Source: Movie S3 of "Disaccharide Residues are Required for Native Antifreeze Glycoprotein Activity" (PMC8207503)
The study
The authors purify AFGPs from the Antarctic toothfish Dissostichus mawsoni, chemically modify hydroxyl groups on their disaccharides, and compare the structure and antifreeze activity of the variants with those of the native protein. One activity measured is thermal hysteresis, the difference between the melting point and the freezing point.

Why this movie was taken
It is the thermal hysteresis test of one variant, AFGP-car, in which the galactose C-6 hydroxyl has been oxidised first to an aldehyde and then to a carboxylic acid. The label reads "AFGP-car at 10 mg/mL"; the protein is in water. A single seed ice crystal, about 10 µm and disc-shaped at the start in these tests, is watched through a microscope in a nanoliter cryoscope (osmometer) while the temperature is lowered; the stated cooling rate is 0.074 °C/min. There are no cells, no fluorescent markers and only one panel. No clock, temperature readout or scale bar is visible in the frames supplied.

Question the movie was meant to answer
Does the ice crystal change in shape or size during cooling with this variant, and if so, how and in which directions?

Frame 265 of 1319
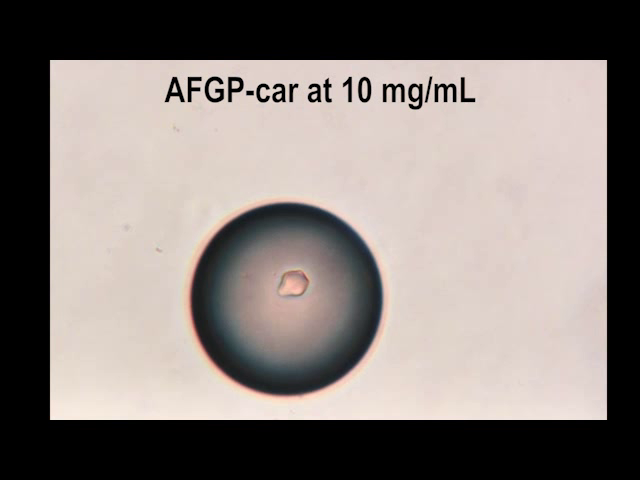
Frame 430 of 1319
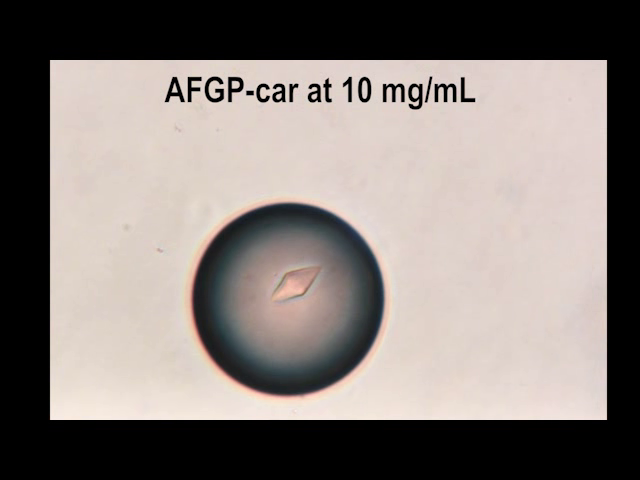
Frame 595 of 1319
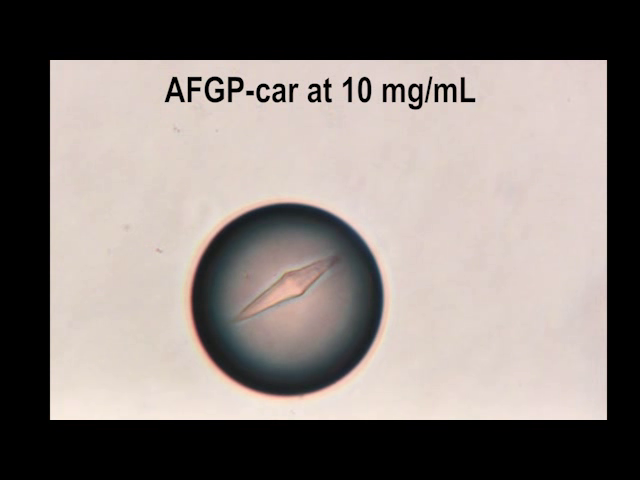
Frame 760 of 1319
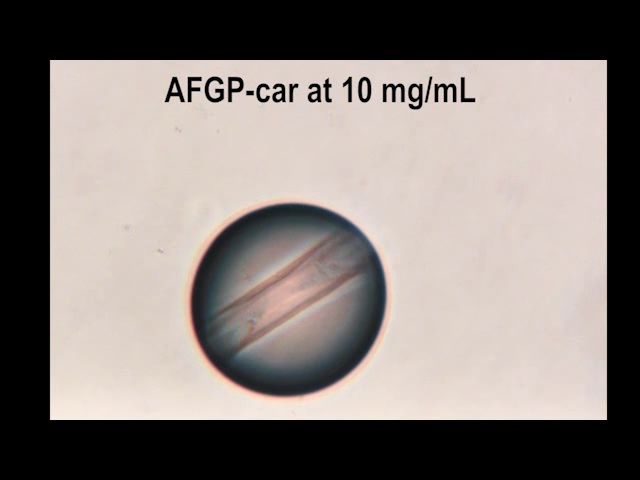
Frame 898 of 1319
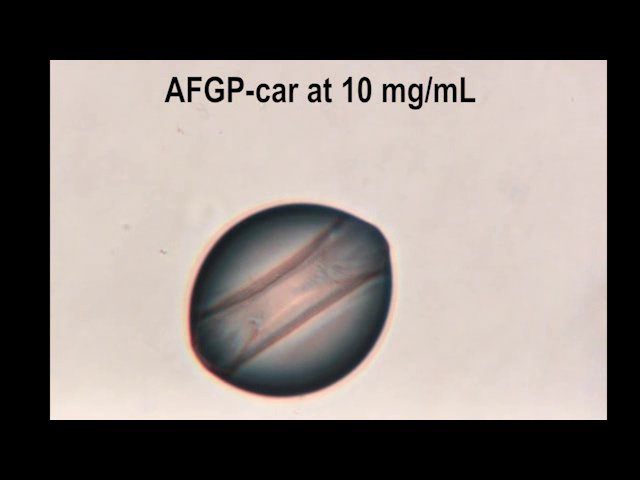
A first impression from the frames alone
The arms fill in laterally to the old waist width within a few tens of frames, then widening slows. Seen: at 603 the crystal is a spindle with a clear waist; at 640 the arms are thicker but the waist still shows; by 678 it is a nearly parallel-sided column. Later widening is slower. The notes call side growth gradual, but this conversion is comparatively abrupt and then slows. Inference: young arm surfaces, exposed for the least time, may be poorly covered and fill until they are level with the older, better-covered prism faces. A self-limiting fill set by the old waist would be a visible record of surface age. The tips reach the dark margin at about the same time, so blocked ends or a temperature step could also trigger it.

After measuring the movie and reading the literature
Ice spindle fills out before its waist widens
In one drop of a weakened fish antifreeze, the tapering arms of an ice needle thickened in separate bursts while its old middle kept its width; the whole crystal then widened at about the time its ends began to deform the drop, without stopping at the old middle width.

Tests that would settle the cause (temperature log, different hold times, labelled protein, more drops) cannot be run on this movie, so what follows is an order of events in one crystal, with the cause inferred.

Antifreeze glycoproteins hold ice as a small bipyramid until the solution is cold enough for it to escape. With the carboxylated variant the crystal creeps along its long axis. The first reader saw the tapering arms fill to the old waist width and then slow, and proposed that younger surfaces carry less protein and fill until level with older faces.

The shape change is real. The waist stayed at 27.8 px for about 200 frames while the arms (u=-35, u=+32) thickened from 0.50-0.67 of it at frame 595 to 0.88-0.99 at 678, with no splice or focus shift.

The proposed limit came out against. At 655, as the waist began to move, 0 of 10 arm positions had reached the old width; by 678, 9 of 10 had passed it and the waist was at 31.8 px. Only 3 of 10 positions lingered near the old width, all beside the waist. Slowing was gradual and shared by the waist.

Two stages appear instead. The 4 outline edges first advance in bursts at mostly different times between 565 and 640; two bursts overlap near 555-565. From about 649 all widen together, and the drop begins to bulge at the crystal ends at 652-658. That bulge is near the noise at first, unmistakable only by 676-688, and measured in this movie alone. Since arm filling began earlier, tip contact cannot explain the first stage.

Arms thickened ahead of the waist in 3 of 3 spindle movies (AFGP-car, AFGP-ipp, AFGP 8). The AFGP 8 waist also widened, from 17.5 to 23 px, partly across a focus change. AFGP 8 paused near parallel-sided, as the age idea would like; AFGP-ipp arms stalled near 0.6 of waist width. Native AFGP and AFGP-ald made spicules and do not test it.

The authors already describe the main sequence: fits and starts, no widening of the original bipyramid, a-axis growth at the interface, and pyramidal planes possibly growing as weakly held protein is displaced. They plot only hysteresis activity. Only the local-width timing and edge-by-edge bursts are added. Local and stepwise growth with such proteins is known.

Weak adsorption on pyramidal faces, and tip contact as the switch, remain inferences; a cooling contribution near frame 650 is possible. The age record is not supported.

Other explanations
A. Self-limiting fill set by surface age (first reader). For: arms grow while the old waist is flat; 3 of 10 positions linger near the old width; in AFGP 8 arms are 0.85-0.98 of the waist and all positions nearly still at about 1085-1130. Against: 0 of 10 positions had reached the old width when the AFGP-car waist moved; 7 of 10 do not linger there; AFGP-ipp arms at u=-35 stall for about 300 frames near 0.6 of waist width. Age was not tested. About 10%.

B. A temperature step. For: no log; all edges and the waist move within about 15 frames near 650. Against: the earlier bursts are mostly not synchronous; the authors say lateral growth goes on without further cooling. About 25% as a contributor to stage 2, about 5% as the sole cause of the filling.

C. Blocked tips alone. For: stage 2 timing. Against: the left arm steps at 565-589 while the left tip was still extending in the clear zone. Cannot explain stage 1.

D. Facet geometry with no age effect: layers end at the prism edge, so the shape tends to a column. For: the lower-left step is wedge-shaped, 1 px near the waist rising to 4.75 px on the arm (one step, one edge). Not separable from A in stage 1 by this movie. About 50% as part of the mechanism.

E. Tracking, focus or splice artefact. Rejected for AFGP-car: visible by eye, stable waist, no splice. Remains a concern in AFGP-ipp tracks before 3000 and AFGP 8 near 949.

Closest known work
Nearest: PMC8207503 (source; opened, text and supplement). Same: the movies and the two-stage order in words. Left as new: only local-width timing and edge-by-edge bursts, in one crystal.
PMC3481565 (opened, passages): bipyramids grow by the tips in the hysteresis gap; occasional local growth near the freezing point, more pronounced in AFGP; LpIBP grows stepwise mainly along the a-axes after burst. Differs: no arm-to-column filling at a fixed waist.
PMC4233703 (opened, passages): exposure time raises hysteresis of hyperactive AFPs, hardly that of a moderate AFP; it also cites AFGP adsorption signals that rise for about 60 min, which would favour an age effect. Modified AFGPs not tested in the passages read.
PMC5338005 (opened, passages): oscillating basal-face growth with AFGP, possible macrosteps. Differs: basal faces, microgravity.
PMC7175324 (opened, passages): bipyramid and tip burst; no column filling in the passages read.

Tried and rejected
Drop-edge radius at 0.25 px gave only a rough bulge time; refined in a check after a failed script, but its perpendicular controls are not independent of the circle fit. First edge tracks in AFGP-ipp and AFGP 8 were captured by specks and stray edges; AFGP 8 was re-tracked, while AFGP-ipp is used only after about frame 3000 and for order and plateau. AFGP-ipp shows apparent jumps at several positions near 2930-2980, which mix with tracker recovery; if real they would be more synchronous than in AFGP-car and go against separate bursts. Tracks at u=-15 before 555 are unreliable. A power-law fit to waist width depends on the start frame (exponent 0.75-0.80), so no growth law is claimed. Sweep direction of the lower-left step looks waist-to-tip, but 3-frame sampling is too coarse to claim it.

